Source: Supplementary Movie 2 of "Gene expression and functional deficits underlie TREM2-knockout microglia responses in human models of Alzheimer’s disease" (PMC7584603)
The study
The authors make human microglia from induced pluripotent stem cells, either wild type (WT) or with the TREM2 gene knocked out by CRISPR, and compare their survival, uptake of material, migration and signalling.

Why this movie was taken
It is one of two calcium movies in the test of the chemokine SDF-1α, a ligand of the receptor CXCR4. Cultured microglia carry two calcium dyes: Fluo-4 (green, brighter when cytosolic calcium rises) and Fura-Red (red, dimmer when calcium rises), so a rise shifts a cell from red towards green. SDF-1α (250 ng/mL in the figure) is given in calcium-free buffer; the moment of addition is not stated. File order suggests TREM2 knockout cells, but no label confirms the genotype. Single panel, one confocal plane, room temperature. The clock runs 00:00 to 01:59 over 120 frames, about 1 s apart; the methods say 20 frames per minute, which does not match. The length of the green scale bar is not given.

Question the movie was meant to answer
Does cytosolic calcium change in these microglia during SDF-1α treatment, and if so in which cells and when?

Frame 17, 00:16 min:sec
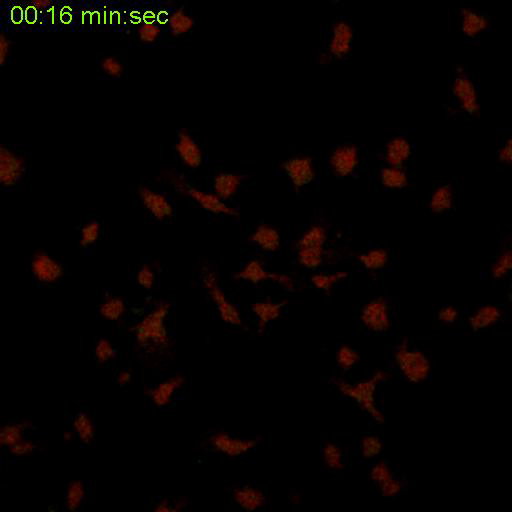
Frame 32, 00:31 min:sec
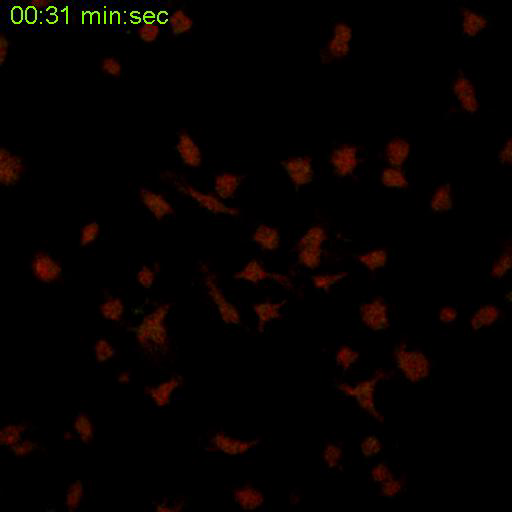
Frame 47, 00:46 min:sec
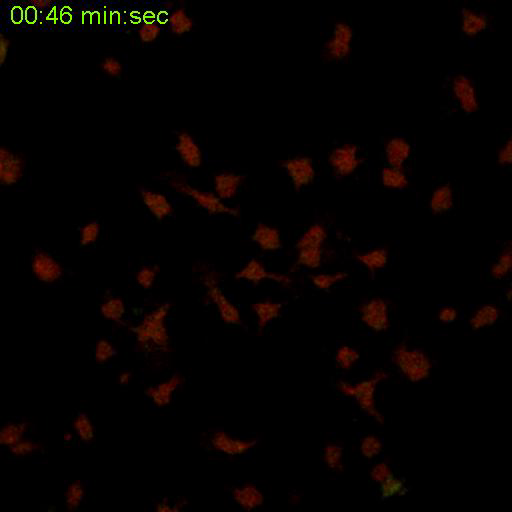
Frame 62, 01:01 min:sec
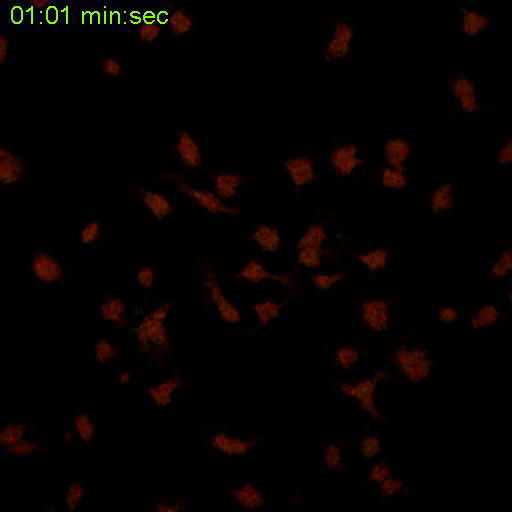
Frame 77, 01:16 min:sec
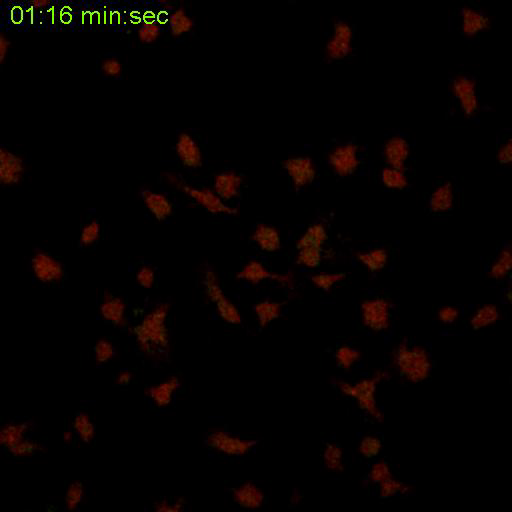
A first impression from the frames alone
Calcium rises in the process tip and veil before the soma, and the veil clears in patches. Seen: at 00:37 Fluo-4 is bright in the thin process and veil while the soma still looks near rest. At 00:40 the soma is bright and only broken patches remain in the veil. By 00:44 both are dark. Established: IP3-driven release can start where receptor density or surface-to-volume ratio is highest. Inference: the probing edge may act as the sensor that recruits somatic stores, and the patchy fading may reflect separate store domains. Alternatives are that thin compartments simply reach threshold faster, or that the veil belongs to another very flat cell. This is one cell at 1 s sampling.

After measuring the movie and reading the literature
One cell's arm lights before its body
In one human microglial cell, a calcium signal filled the long arm about five seconds before the cell body, but of eleven responses where a cell had an arm to compare, this was the only one in which the arm was clearly first; in four the arm was clearly later.

The sensor idea fails its main test. If the probing edge started these signals, arms should lead in other cells. Among 11 events with a separable appendage, the arm is clearly first in one, this cell; clearly later in four; unresolved in six. In this movie that is 1 of 4, in Movie 1 0 of 7. Tests of mechanism, meaning fast imaging, a membrane label, store or receptor maps and a local puff, cannot be run on these files.

The observation itself is sound. A central cell sends a thin process to the right, ending in a forked veil. In frame 38 the shaft and fork reach their maximum while the soma has made 13% of its rise; the soma peaks in frame 40. The half-rise lag is 1.66 frames [1.51-1.77]. The dye ratio agrees, 1.46 against 0.39, so thickness is not the cause. Shaft and soma share scan rows, so raster timing is not either.

Several measurements cut against the first reading. The shaft and fork lead, while the lower veil arm comes later and peaks with the soma. A weak foot one frame earlier lies in soma and shaft, not in the fork or lower veil, and the soma is already 9.8 SD up at frame 38. At frame 41 the patches fit plain dimming; only later do the two arms outlast the stalk. The printed clock is misleading: movie peaks match the knockout traces in Supplementary Fig. 4b at 3 s per frame, as in Methods. The lag is therefore about 5 s, and the genotype is knockout.

My reading, inferred, is that in this cell calcium crossed threshold first in the shaft and spread both ways. The intermediate neck and the earlier process-side half of the soma support it. Independent firing of the two parts is a serious rival at this sampling. A second flat cell is unlikely, since the nearest candidate stays flat and the cell above it later fires without lighting the veil. SDF-1a is the likely trigger, but one cell fired before it was added.

The paper shows this cell in the Fig. 5c projection and averages whole cells; I found nothing on order within a cell. The nearest paper, PMC12772526, reports process-origin microglial signals travelling toward or away from the soma about equally in mice, which fits the mixed order counted here. What remains new is one human cell with the order after SDF-1a: real, but a single example.

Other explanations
1. Shaft and soma fire independently with different delays, no travelling wave (about 25%). For: early foot in both, soma 9.8 SD up at frame 38, 3-s sampling. Against: intermediate neck.
2. Veil belongs to another flat cell (about 8%). For: upper arm points to the cell at (310,255); veil red very dim. Against: that cell stays flat; the cell above fires at frame 80 with no veil signal. This could hold for the outer arms only; the shaft is continuous with the soma.
3. Specialised tip sensor (about 4%). For: extremity before soma here. Against: shaft before lower arm, foot not in veil, 1 of 11 events.
4. Ligand front of about 3 um/s (about 1%): would need about 100 s to cross the field; Movie 1 cells across the field mostly start within frames 33-37.
5. Raster, thickness or compression artefact (about 2%): same rows, ratio agrees, 17-31 SD.

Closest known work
Nearest: PMC12772526 (Glia 2026, opened): mouse microglia in vivo; signals mostly arise in processes and, when they propagate, go toward or away from the soma about equally, pausing at branch points. Same: process-origin signals and mixed direction, as in the counts here. Differs: spontaneous, in vivo; events entering the soma excluded from direction analysis; no CXCR4. Left as new: one human iPSC-microglia whose process leads and whose soma follows after SDF-1a in calcium-free buffer.
PMC11089000 (opened): astrocytes, process-to-soma spread over seconds with thresholding; other cell type.
PMC7402678 (opened): process signals and waves synchronous between processes and soma after seizures.
PMC4424843 (opened): transients in soma and processes, or mainly processes, after injury.
PMC8906810 (opened): TREM2-KO iPSC-microglia with ADP; no order within a cell in the parts read.
PMC8085234 (abstract only): leading-edge calcium pulse in neutrophils through TRPM2.

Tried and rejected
General process-first rule: rejected, 1 of 11 first, 4 of 11 last, 6 unresolved. The last are Movie 1 appendages at -0.11 [-0.18,-0.08], -0.22 [-0.41,-0.07], -0.30 [-0.60,-0.08] and -0.58 [-0.95,-0.11] frame; a main-movie appendage is also late but unresolved, -0.59 [-0.92,0.09].
Earlier core-against-edge map: 20 of 25 events at 0.2 frame or less; four Movie 1 events favour the edge by 0.44-0.63, of which one is the forked cell and the others were noisy or next to other responders. That metric also misses end-to-end waves, so a check replaces it. A check leads of 0.48, 3.83 and -4.09 come from two touching cells and are excluded.
Raster or repeated frames; brightness only; veil owned by the cell firing at frame 80; patchy store domains at frame 41. Lower-arm red rises from about 1 to 8 over the movie, so the veil may be extending, but compression blocks make this weak.

